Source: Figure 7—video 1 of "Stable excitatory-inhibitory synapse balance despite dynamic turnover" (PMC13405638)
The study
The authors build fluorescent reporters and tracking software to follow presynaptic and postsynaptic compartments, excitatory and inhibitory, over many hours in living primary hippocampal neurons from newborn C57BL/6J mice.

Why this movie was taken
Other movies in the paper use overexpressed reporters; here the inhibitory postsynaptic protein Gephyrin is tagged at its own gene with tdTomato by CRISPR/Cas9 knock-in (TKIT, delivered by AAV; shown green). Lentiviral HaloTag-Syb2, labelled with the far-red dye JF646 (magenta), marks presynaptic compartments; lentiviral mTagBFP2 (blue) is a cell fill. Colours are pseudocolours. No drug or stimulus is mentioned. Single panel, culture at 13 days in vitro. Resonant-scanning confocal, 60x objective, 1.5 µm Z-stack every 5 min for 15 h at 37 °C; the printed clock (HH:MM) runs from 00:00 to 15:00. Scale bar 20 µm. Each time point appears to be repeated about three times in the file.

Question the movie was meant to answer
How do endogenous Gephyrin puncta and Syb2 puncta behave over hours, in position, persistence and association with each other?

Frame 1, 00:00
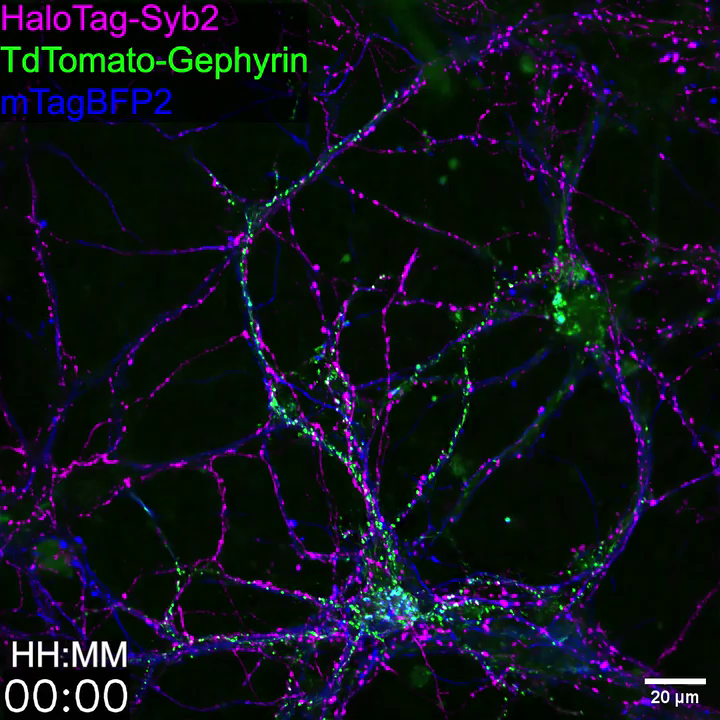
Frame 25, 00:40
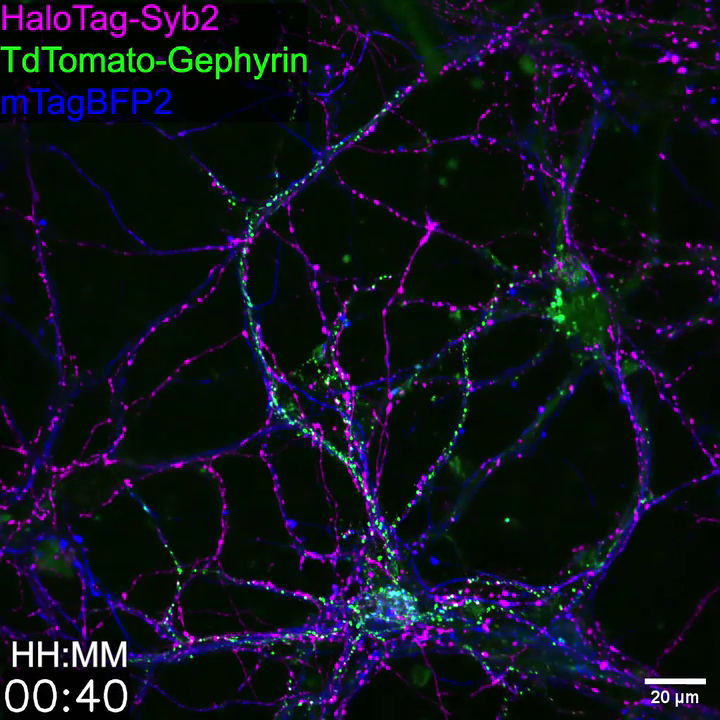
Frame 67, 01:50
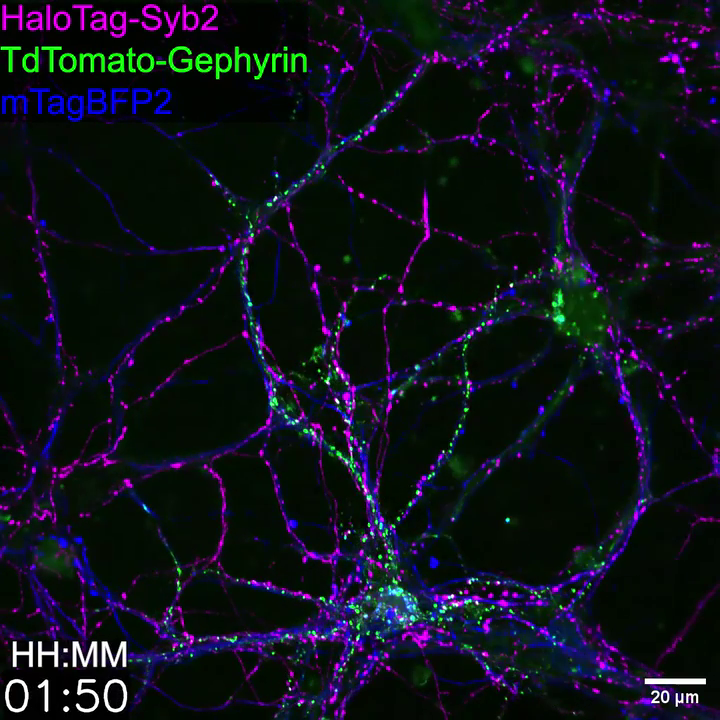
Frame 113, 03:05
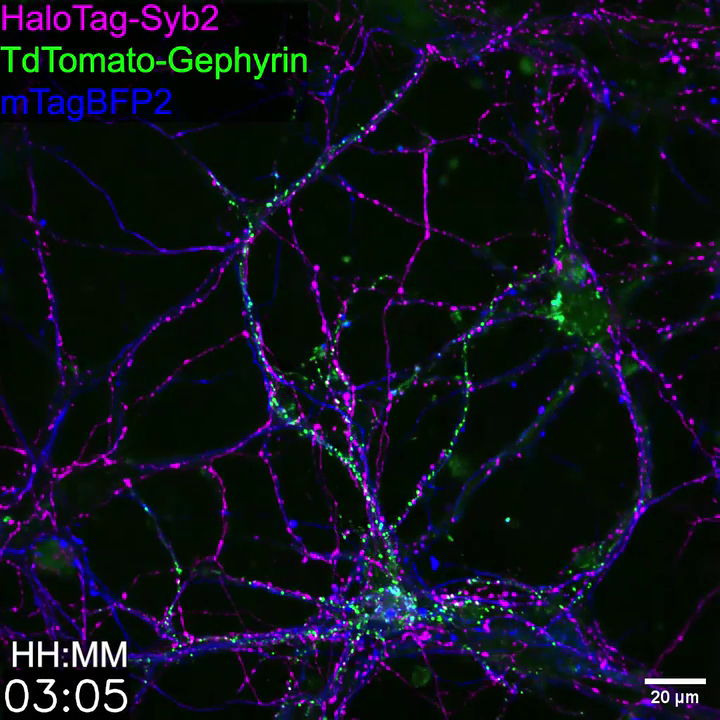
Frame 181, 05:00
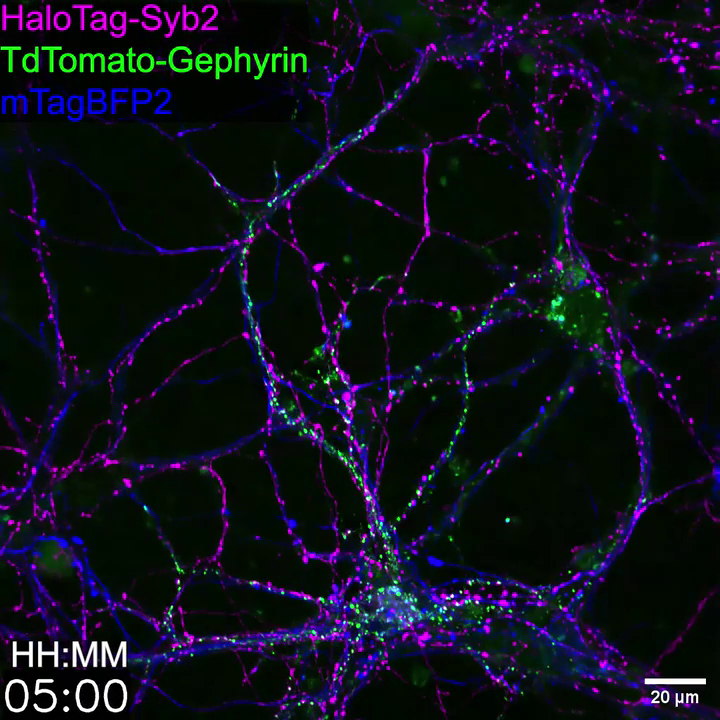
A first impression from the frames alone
Endogenous Gephyrin detections fall by about a quarter while survivors stay bright and Syb2 numbers stay level. The earlier measurements give about 60-70% of early clusters with a counterpart at 15 h, fewer detections overall, and survivors at about 95% of their brightness. Uniform bleaching should dim survivors too. This hints at selective loss or merging of postsynaptic scaffolds without loss of presynaptic puncta. Wider culture maturation, imaging stress or a depth shift are alternatives. The background does not predict an asymmetric decline.

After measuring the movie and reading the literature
Labelled inhibitory synapse spots fade over fifteen hours
In two of two movies with red-labelled Gephyrin, detectable spots fall by roughly a quarter to two fifths over 15 hours while presynaptic spots hold level, but the red signal itself also dims, so real loss of synapses is not shown, and the paper's own graphs already contain the fall although its text calls the density steady.

Gephyrin is the scaffold that holds inhibitory receptors opposite inhibitory terminals. If its clusters vanished while presynaptic puncta stayed, the postsynaptic side would be eroding alone. The first reader leaned that way because survivors seemed to keep 95% of their brightness, which would argue against bleaching.

That argument fails. Half of the early clusters (248 of 497) are clipped at the display maximum. Kept clipped clusters end at 0.86 of their starting contrast, kept unclipped ones at 0.74. When I clipped the Syb2 channel similarly and dimmed it by a known 0.65, its clipped survivors also read 0.86. Bright survivors are therefore what a dimming label would leave behind.

The fall in number is seen. Half-hour averages give 24-31% fewer Gephyrin detections across five thresholds, with Syb2 level. Drift is negligible and the fill does not dim. The other tdTomato-Gephyrin movie opened shows the same, 25-40%; the one Homer1 movie shows less, 7-18%.

The cause is untested. Dimming the first Gephyrin frames to 0.65, the factor measured in one soma's diffuse label, would remove roughly 60-65% of the missing detections at low thresholds (interpolated). Dimming alone also turns balanced Syb2 turnover (171 losses, 186 gains) into 255 against 125.

Several measurements pull the other way. After correction by 0.65-0.75, strong Gephyrin losses on dendrites still outnumber gains, 31-40 to 8-11, balancing only near 0.5. No single dimming factor fits all thresholds. Other diffuse regions changed less than that soma. Over half of the strong losses had most of their fall within one hour, though these traces are noisy. Some real net loss therefore remains possible. Merging gained no support, and loss was not clearly commoner away from Syb2. Raw stacks and sister fields imaged only at 0 and 15 h are the missing tests.

The result is already in the source paper. Figure 7E plots Gephyrin density sliding from about 0.34 to 0.23 puncta per micrometre in five cultures with Syb2 flat; Figure 5G-H repeats it for the lentiviral reporter, and eliminated Gephyrin tracks outnumber nascent ones in Figure 7C. The text calls these densities steady or stable. The nearest outside study, Rubinski and Ziv, found stable Gephyrin puncta numbers and a slight brightness decrease not due to bleaching. What remains new is a modest caution: the 'eliminated' Gephyrin fraction needs a dimming control before it is read as synapse loss.

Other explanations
1. Net loss of real clusters in addition to dimming (about 25-30%). For: the residual 31-40 losses vs 8-11 gains; tracked Gephyrin 23.7% eliminated vs 12.4% nascent, Syb2 18.2% vs 22.2%. Against: dimming alone produces such an imbalance; Syb2 with balanced turnover (171 losses, 186 gains) becomes 255 vs 125 when dimmed to 0.65. 
2. Merging (<10% as main cause). A rise within 8 px was seen at 29 of 53 strongly lost sites, less often than near kept sites (83%); coarse test, no support. 
3. Depth shift (about 10%, local only). Regional fill ratios 1.00-1.18 and steady Syb2 speak against a general shift; not testable per branch in a projection. 
4. Less Gephyrin protein per cluster without bleaching (about 15%; overlaps with 1). Rubinski & Ziv saw a slight brightness fall that was not bleaching, but no fall in number. Untested here. 
5. Imaging damage. Syb2 and fill are intact; untestable without unimaged sister fields.
(The percentages are not exclusive.)

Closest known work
PMC13405638 (source, opened): the same fall, plotted in Figs 7E and 5G-H and called steady; no cause given. Left as new: only that the movie's survivors do dim once clipping is allowed for, and that dimming can produce the plotted imbalance. 
PMC4658206 (Rubinski & Ziv 2015, opened), nearest outside paper: mTurq2-Gephyrin followed for days. Same: slight brightness decrease. Differs: it was not bleaching there, puncta numbers were stable with a small early rise, imaging was hourly. 
PMC13225912 (Sema4D, eNeuro 2026, opened): live Halo-/GFP-Gephyrin for 1 h; photobleaching fitted and corrected in cluster-intensity traces. No long-term decline studied. 
PMC11557243 (gephyrin intrabody, motor cortex): search result only, not opened.

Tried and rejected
Lateral drift: <=0.2 px. Display rescaling: fill and Syb2 do not dim. Frame-0 compression: single-frame Syb2 also drops about 11% in the first 1.25 h, so averaged frames were used. Right-soma aggregates as the source of imbalance: excluded, result unchanged. Pairing: strong loss 12.7% of 267 sites with Syb2 nearby vs 16.1% of 118 without; no clear selectivity. Timing: 31 of 53 strong losses had their steepest hour in the first 3 h, and 29 of 53 had over 70% of the fall within an hour, but traces fluctuate so much that abrupt and gradual loss could not be separated; this leans against purely smooth fading. First isolated-spot coordinates missed the spot, redone. A second diffuse region sat at background and was unusable; other diffuse regions fell little or were near background (lower right 23->21, left soma 14->12 raw), so the 0.65 reference rests on one soma. Last frame of Fig. 1 video 1 is black; earlier frames used.

